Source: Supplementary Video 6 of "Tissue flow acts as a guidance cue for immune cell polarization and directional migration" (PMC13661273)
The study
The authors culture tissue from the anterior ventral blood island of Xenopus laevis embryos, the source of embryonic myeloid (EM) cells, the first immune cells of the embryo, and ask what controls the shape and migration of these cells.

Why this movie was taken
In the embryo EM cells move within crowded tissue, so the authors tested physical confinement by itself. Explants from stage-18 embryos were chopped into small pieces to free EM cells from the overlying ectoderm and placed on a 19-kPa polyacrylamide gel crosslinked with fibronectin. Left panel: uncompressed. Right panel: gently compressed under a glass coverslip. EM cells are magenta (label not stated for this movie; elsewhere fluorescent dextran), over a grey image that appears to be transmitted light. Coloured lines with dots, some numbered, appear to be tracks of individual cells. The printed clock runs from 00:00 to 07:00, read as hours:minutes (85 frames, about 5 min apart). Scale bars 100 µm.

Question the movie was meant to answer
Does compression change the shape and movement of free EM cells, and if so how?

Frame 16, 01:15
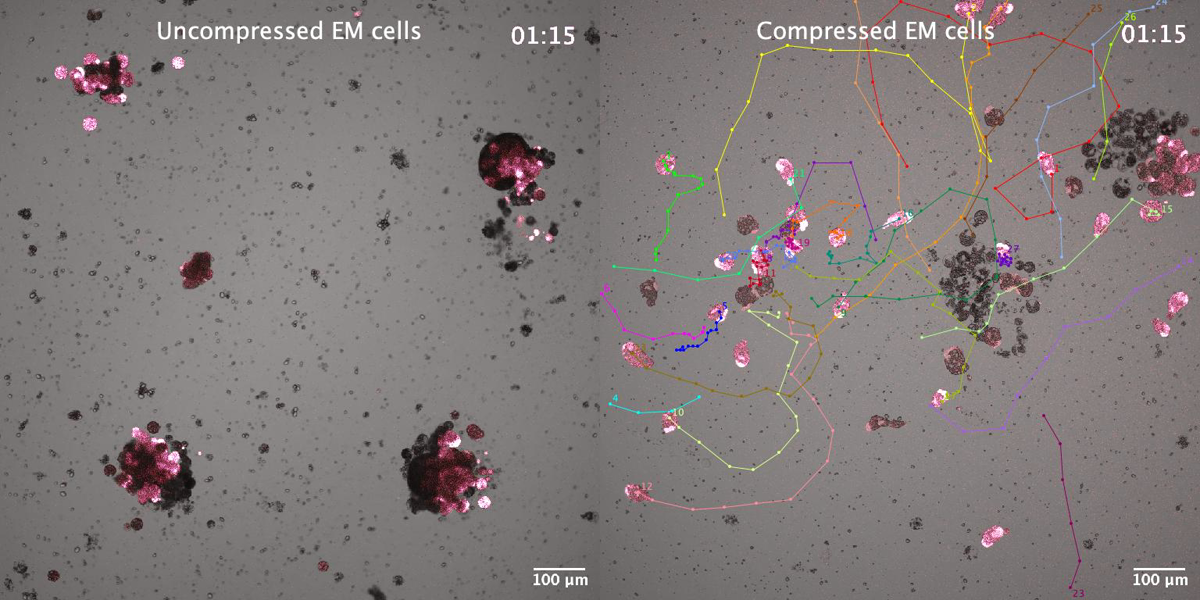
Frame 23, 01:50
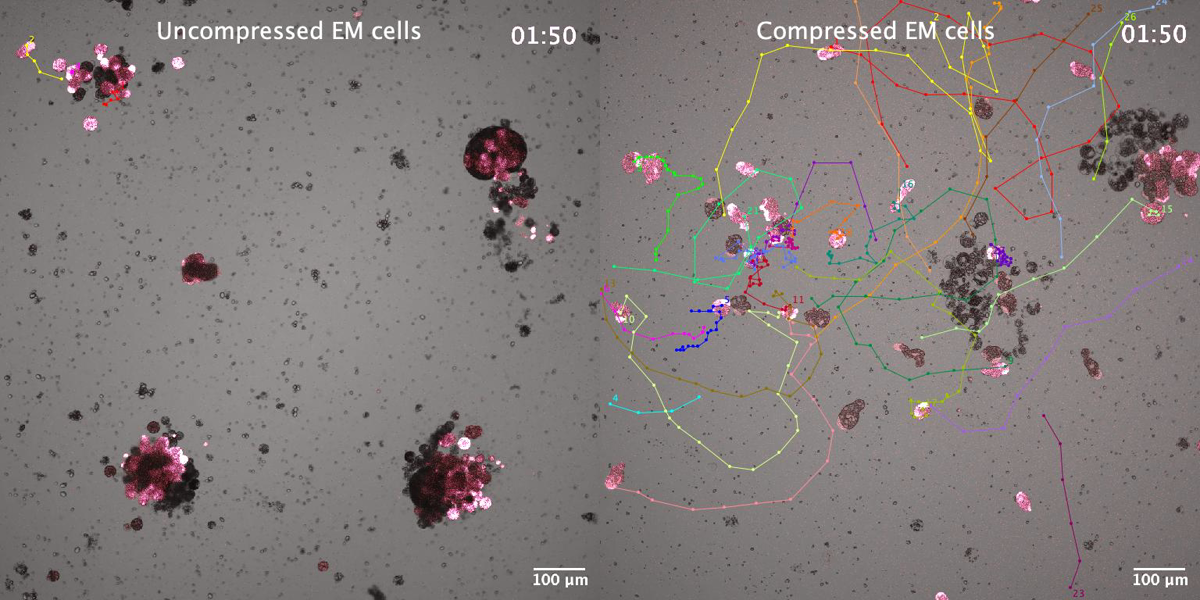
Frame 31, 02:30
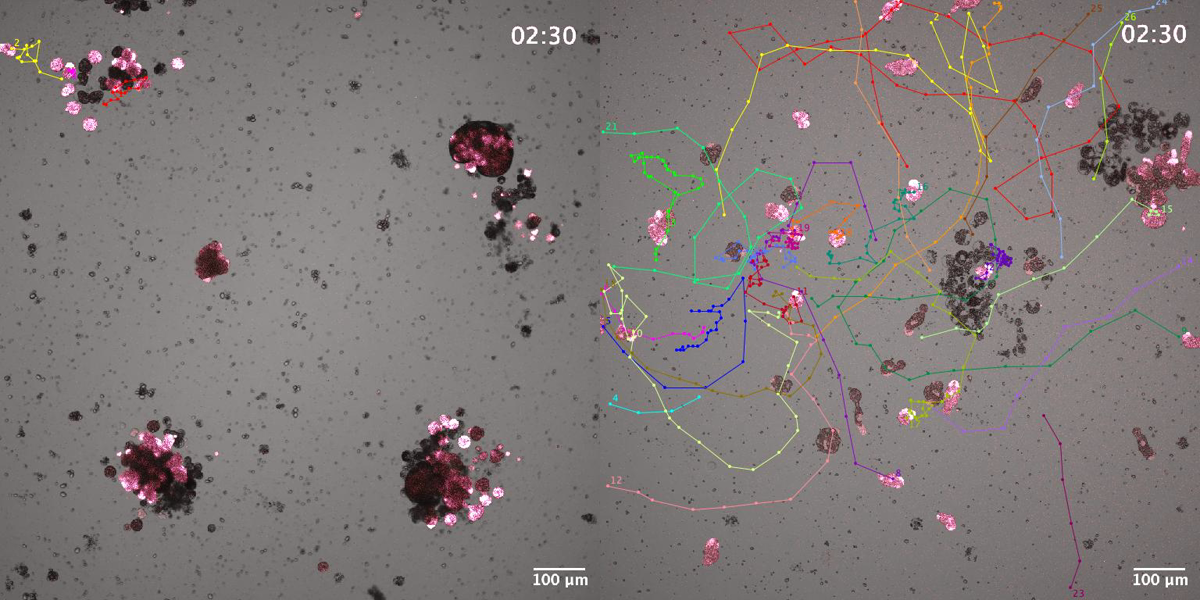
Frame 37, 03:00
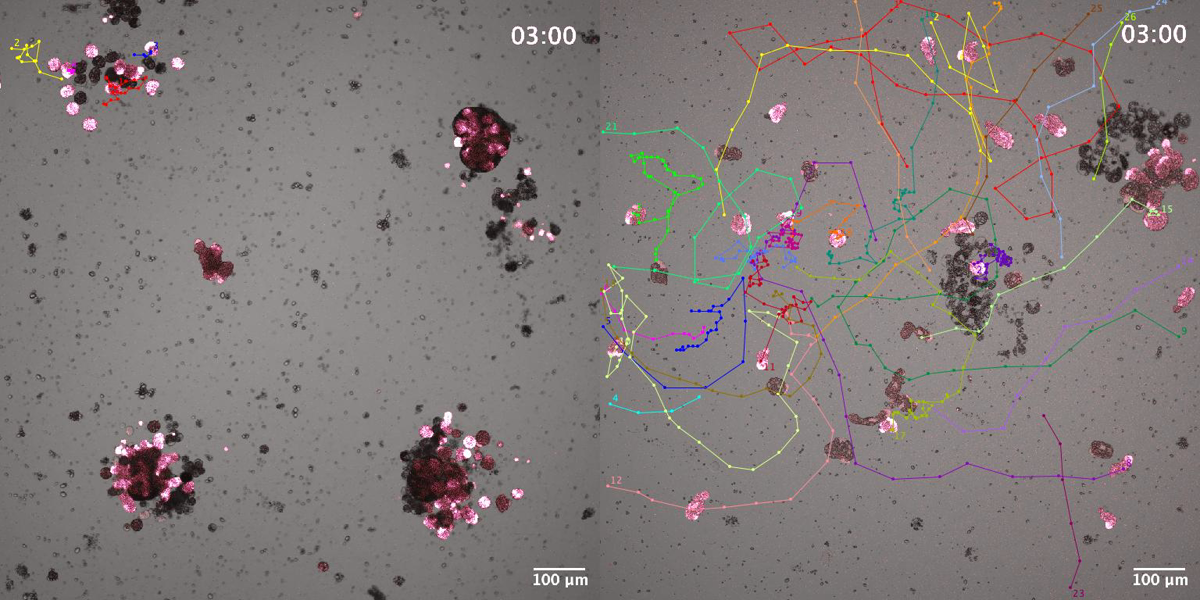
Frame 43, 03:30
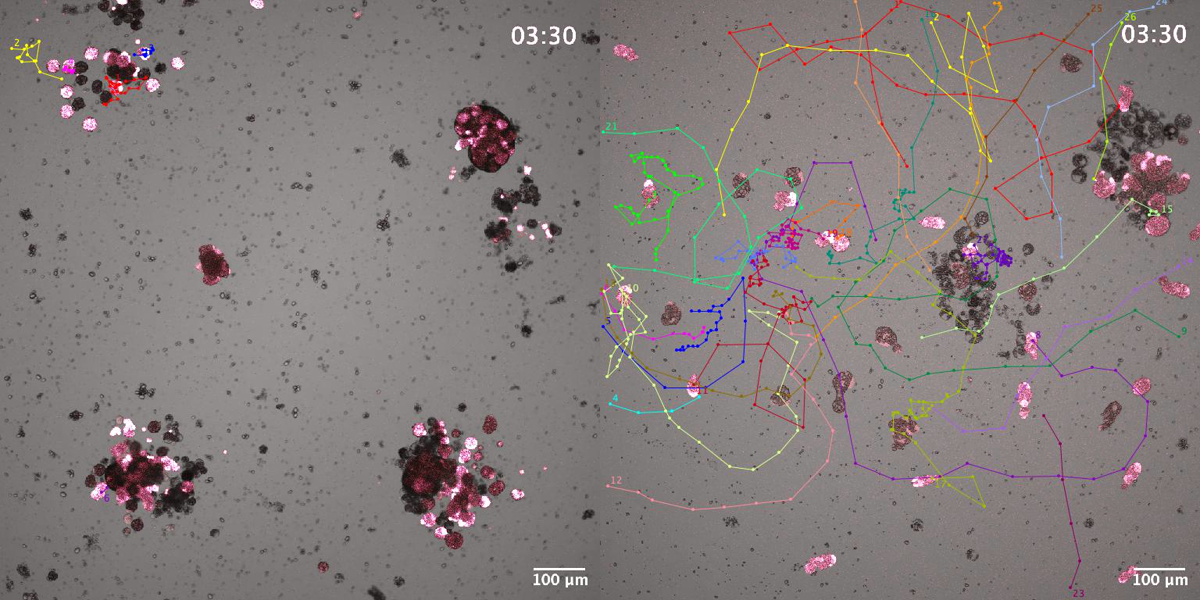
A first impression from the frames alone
Stalled cells may be in amphibian 'circus movement', with running starting when the rotating cap locks in place. Seen: cell 16's smooth, yolk-poor cap appears at different points on its edge between about 01:35 and 02:30 with little travel. By 02:35 the cell is long with one cap in front and then runs straight. Cell 17 does likewise before its run by about 03:20. Established: dissociated amphibian embryonic cells can show blebs that travel around the circumference. Inference: the stall may be an active rotating-bleb state rather than a loss of protrusion, and the switch to running may be the arrest of that rotation. Five-minute sampling cannot show whether the cap slides round or blebs arise independently.

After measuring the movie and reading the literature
Stalled immune cells bleb, but circling is unproven
Two squeezed frog embryonic immune cells that paused between runs kept pushing out clear caps in changing directions, and in one cell filmed faster in the same paper such blebs formed mostly opposite a myosin-rich tail and turned either way, with no sign of one bleb circling the cell.

What could not be tested comes first: no movie opened films stalled cells every 1-5 s with an actin label, and tail release was not counted across cells. The cause of stalling and of running is therefore inferred.

Under a coverslip, Xenopus embryonic myeloid cells mostly run, but some stop for an hour or more. The first reader saw that two stopped cells keep making a clear cap in a new place each time, and proposed 'circus movement', a bleb that runs round the cell, with running starting when it locks.

The description holds in 2 of 2 cells. Caps of cells 16 and 17 visit all sides while the cells creep, and both then leave at about 17 um/min with the cap in front. Locking is doubtful: cell 17's cap turned widely again within two frames of leaving, and only 62% of fast frame pairs have the cap within 45 degrees of motion. Slow pairs (6-12 px) turn by 97 degrees, but the stillest pairs by only 65.

Half of the interpretation survives: the stall is active protrusion, not its loss. Rotation is not shown. Same-sign turning leans that way in both cells (0.67, 0.65) but not significantly (p=0.10, 0.13), and five-minute frames would hide fast circling. In Supplementary Video 8, one compressed cell followed at 20 s has its largest bleb within 60 degrees of the pole opposite its myosin tail in 40 of 51 frames, and turns either way (same sign 0.53). After five minutes bleb direction has changed by 82 degrees and the myosin axis by 52. That would look like a wandering cap in the main movie. The bias depends on excluding blebs within 45 degrees of the tail; the unfiltered measure, which counted the tail itself, showed none.

That cell also shows one slow-to-fast change, from about 4 to 19 um/min. Its tail shortens, small blebs burst out around it, blebs change side, and a bleb then leads. Cell 16 has a fixed thin lobe during its stall; cell 17 does not.

Against this reading: one measured cell, a 278-degree sweep in one sense, a larger cell whose bleb swaps sides every 20 s, and blindness to revolutions of 40 s or less.

The parts of the paper read report amoeboid shape and rear myosin under compression, not stalls or cap dynamics. Stochastic bleb stabilisation under confinement (PMC4328143) and blebbing tumbles between runs (PMC5010735) are known in zebrafish. What remains is a new cell type for a known behaviour.

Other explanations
1. True circus movement, stopping at run onset. For: caps visit all sides in 2 of 2 cells; non-significant same-sign lean in both; 278 deg sweep; side changes in the larger Video 8 cell; a revolution of 40 s or less would alias. Against: no sign persistence in the measured 20-s cell (0.53), blebs concentrated opposite a standing MLC tail, and several blebs at once at 200-220 s. Probability 0.15.
2. Independent blebs all round an unpolarised cell. For: cell 17 is round and its 5-min turns match the null (91 versus 91 deg); all-round burst at 200-220 s in Video 8. Against: front-tail axis in most Video 8 frames. Could be a phase of the best explanation. Probability 0.17.
3. Actin-filled lamellipodia. Caps are round, smooth and MLC-poor, which fits blebs, but no actin label was seen. Probability 0.02.
4. Overlay or segmentation artefact. Caps visible by eye in unprocessed frames. Probability 0.01.

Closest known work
Nearest opened: PMC4328143 (Ruprecht 2015, passages). Same: confined embryonic progenitors gain cortical myosin and larger blebs, and a random fluctuation stabilises one front, giving fast migration with rear myosin. Differs: zebrafish progenitors. 
PMC5010735 (2016, passages). Same: runs alternate with slow tumbles with enhanced blebbing and a new direction. Differs: zebrafish mesendoderm in vivo, actin-led runs.
PMC9337749 (review, passages): rear linker proteins and myosin bias blebs forward; no circus passage returned.
PMC4522647 (abstract only): leader blebs in confined cancer cells.
Johnson 1976, circus movements and blebbing locomotion in dissociated Xenopus cells: recalled lead, not found or opened; it could make even this description known.
Left as new: the cell type, and in at most one or two cells a tail change near run onset.

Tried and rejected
First segmentation lost cell 17 at frame 26 and was replaced. First bleb-versus-tail measure gave no bias (R 0.16, 26 of 51) because it counted tail cytoplasm; the 45-deg exclusion that gave R 0.70 was chosen after seeing this. In the unfiltered count 32 of 51 frames had two or more patches, but the tail may be one of them, so this is not used as evidence for several blebs. Background registration failed. Video 5 at 15 s was inspected by eye only, with no full circuit seen. Tail release as a general trigger was not counted and is not claimed.

